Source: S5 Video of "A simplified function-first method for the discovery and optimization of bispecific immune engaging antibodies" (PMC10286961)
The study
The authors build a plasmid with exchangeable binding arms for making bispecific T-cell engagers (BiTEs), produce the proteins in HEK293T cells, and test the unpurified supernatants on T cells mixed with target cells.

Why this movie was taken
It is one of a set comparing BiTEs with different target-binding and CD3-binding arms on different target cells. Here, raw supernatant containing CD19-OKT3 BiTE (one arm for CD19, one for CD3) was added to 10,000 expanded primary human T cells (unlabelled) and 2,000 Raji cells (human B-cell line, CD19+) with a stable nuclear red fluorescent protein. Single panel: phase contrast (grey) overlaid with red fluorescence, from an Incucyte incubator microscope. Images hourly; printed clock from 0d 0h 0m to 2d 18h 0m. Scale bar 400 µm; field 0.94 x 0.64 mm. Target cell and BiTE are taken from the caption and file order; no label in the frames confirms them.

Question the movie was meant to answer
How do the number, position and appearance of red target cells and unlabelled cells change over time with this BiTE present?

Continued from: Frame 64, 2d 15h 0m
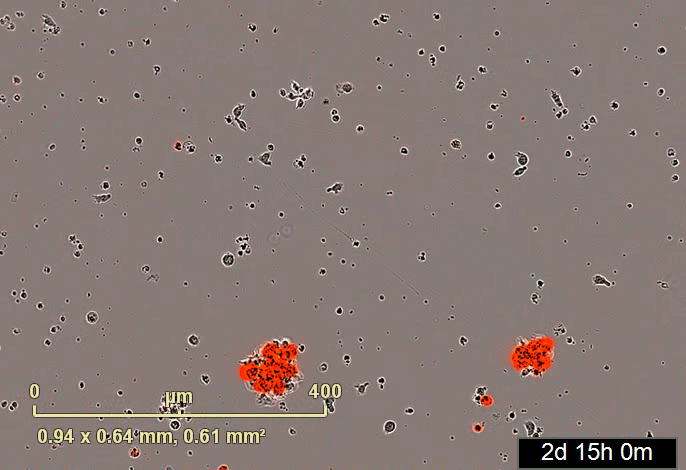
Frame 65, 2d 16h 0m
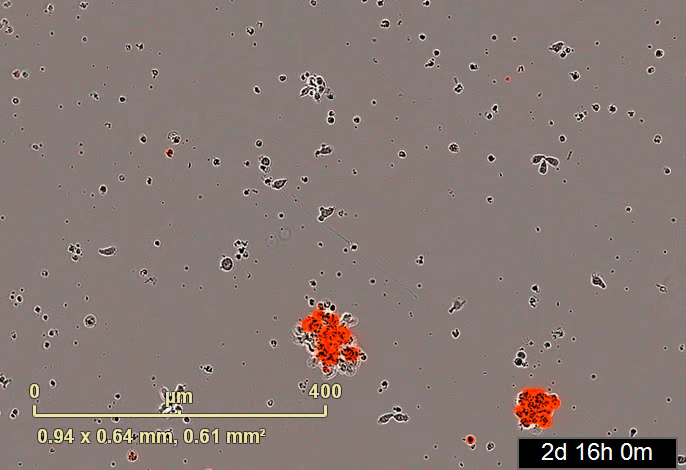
The T cells remain spread around the left Raji aggregate, which stays bright as it travels about 85 µm right and up. The broad rosette becomes a longer mass with T cells on nearly every side and one Raji lobe partly set off at the lower right. Rearrangement explains this better than killing.

The right aggregate moves about 75 µm down and leaves behind the unlabelled group it had neighboured, so the new contact I suggested did not hold. It now lies near the small conjugate's former place, and that conjugate's round, bright Raji cell is no longer separate. The aggregate has probably absorbed it, as may have happened at 58 h, although drift or rapid killing cannot be excluded. Its former partner remains labelled nearby, shifted slightly.

Away from Raji, elongated unlabelled cells meet end to end in twos and threes. These are probably activated T cells adhering to each other; recent division is possible but was not seen.

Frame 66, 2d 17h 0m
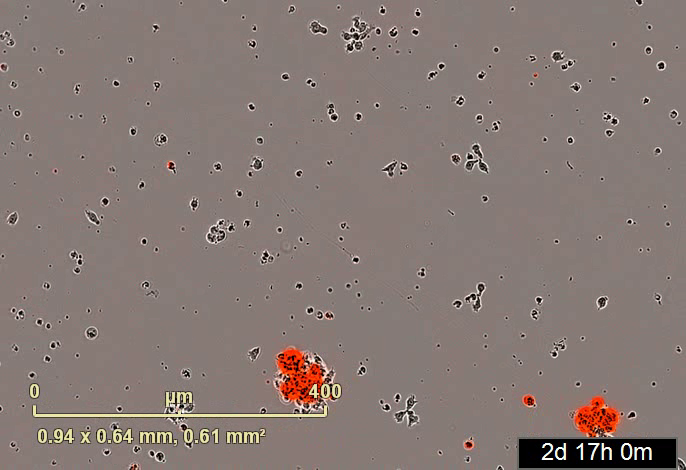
The T cells stay attached to the left Raji aggregate, which remains bright as it moves about 65 µm down and left. Visible T cells now line mainly its right and lower sides, exposing an upper-left Raji lobe, so contacts have redistributed again. Near its former upper edge lies a dim, granular labelled cell beside two unlabelled cells. It may be an injured Raji cell shed from the aggregate, as suspected at 54 h, but a drifting arrival is possible.

The right aggregate moves about 80 µm right, and a round, bright Raji cell now lies where it had been. That is probably the small conjugate's target, hidden or only briefly attached, so my earlier absorption reading now looks wrong and rapid killing unlikely. Its former partner remains in place, still labelled.

Elsewhere, three elongated T cells meet at one point where two met before; a joining neighbour explains this at least as well as division.

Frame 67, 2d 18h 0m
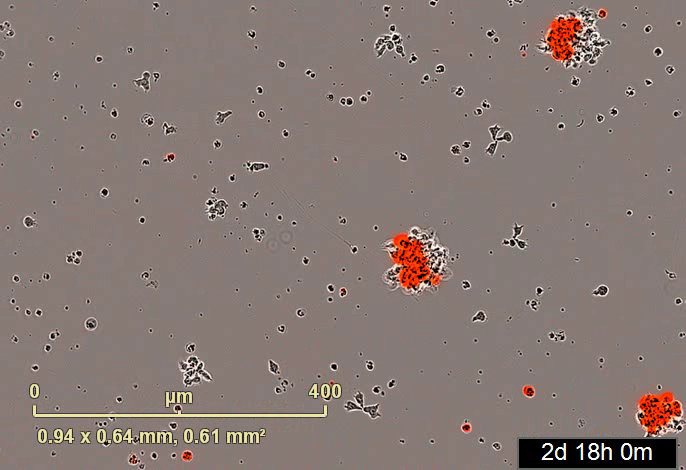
The T cells end the movie packed in a thick, one-sided mass against bright Raji aggregates, so engagement lasts to 66 h without clearing the targets. The left aggregate, if it is the one now near mid-field, has travelled about 220 µm up and right, its largest hourly shift here, carrying a deeper T-cell cap and spread cells at its rim. A similar aggregate has entered at the upper right, with T cells covering about half of it. These caps could reflect recruitment, rotation or local T-cell division, which this view cannot separate. The right aggregate slides about 85 µm toward the edge.

The two lone Raji cells remain round, labelled and mostly free of T cells; the formerly dimmer one has not broken down, weakening my delayed-injury suggestion. The mid-field labelled body has lost its T-cell contact and stays compact.

Overall, T cells bind and cluster with Raji persistently, but killing looks limited and mostly inferred, and drift prevents reliable counting. In the study's companion films with an EGFRvIII-directed BiTE, or with CD19 joined to the other CD3 arm, Raji cells also aggregate, but T cells line only about a tenth to a fifth of the rim against about half here. The T-cell coat, rather than Raji clustering itself, is therefore what this BiTE adds.

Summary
The BiTE should tether CD3 on T cells to CD19 on Raji cells, triggering T-cell signalling and perforin/granzyme killing. At 0 h six clear Raji cells lie scattered and mostly untouched. T cells gather against one by 2 h, and by 18 h they hold nearly all visible targets. These conjugates travel, merge and rearrange without visibly clearing their targets. Single Raji cells become two labelled bodies by 6 h and by 10 h, probably by division. At 20 h two conjugates join into a group of about four Raji cells, and another group enlarges by 26 h, probably through division.

From 45 h, large bright aggregates enter from outside the field, probably reflecting Raji growth elsewhere in the well. T cells shift around them hour by hour and form thick caps by 66 h, while the label persists. Possible deaths involve mainly single cells: a granular object from about 4 h, small bodies left by two T-cell clusters at 34–35 h, a compact body at 46–47 h, and a granular cell at an aggregate's edge at 53 h. The clearest is a round Raji cell that collapses between 53 and 54 h, then fades in place to 66 h. Unlabelled cells rise nearly by half by 30–35 h, then fall back, so lasting T-cell expansion is not shown.

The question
Raji cells go from dispersed singles (0 h) to a few large, bright, T-cell-coated aggregates (60 and 66 h), so labelled area rises rather than falls. Much of the late rise is arrival across the field edges, and several losses are probably drift, so true growth or killing cannot be counted. Unlabelled cells go from scattered to clustered, often irregular or elongated, with thick one-sided caps at 66 h.

There is no no-BiTE control, but three companion Raji films with BiTEs captioned as giving no response help. Raji aggregate there too, so aggregation is not the BiTE's effect. Contact differs: labelled cells or small groups with an unlabelled cell at their side go from about a fifth (0–2 h) to about nine tenths (28–36 h) here, but reach only about three to four tenths there. T cells later line about half of the aggregate rim here, and a tenth to a fifth there. Labelled area at 36–41 h is about 2.2 times its early value here and 2.8–3.6 times in those films, compatible with some restraint of Raji growth but weak evidence with so few, drifting cells. The BiTE thus appears to drive lasting T-cell capture, with limited killing. Target and BiTE identity still rest on the caption and file order.

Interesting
1. Raji cells in aggregates stay bright, whereas most candidate deaths are isolated cells or cells at an aggregate's edge. Crowding might shield targets or dilute lethal hits, but dying cells may simply detach. In other work, lethal hits on B lymphoma cells were all-or-none, while solid-tumour cells needed several hits close together (PMC8410835). Confidence is low to moderate. Confocal imaging with a caspase-3/7 reporter, across controlled aggregate sizes and T-cell ratios, would test it.

2. T cells form one-sided caps at 66 h, after repeatedly changing sides. The comparison films' Raji aggregates are nearly bare, so the coat is probably BiTE-dependent; its one-sidedness is unexplained. Recruitment, T-cell adhesion to T cells, or rolling could explain it. Labelled T cells tracked in 3D, with LFA-1 blockade and a BiTE lacking one binding arm, would separate these.

3. Large, round, unlabelled cells appear by 44–66 h, one remaining at nearly the same place from 51 to 66 h. They could be T-cell blasts, swollen dying cells or Raji that lost their label. The last would mimic killing in red-cell counts, and the cell that collapsed at 54 h shows that label can fade while the body stays. Their presence is fairly certain, their identity unknown. CD3, CD19 and viability staining at the endpoint would identify them.

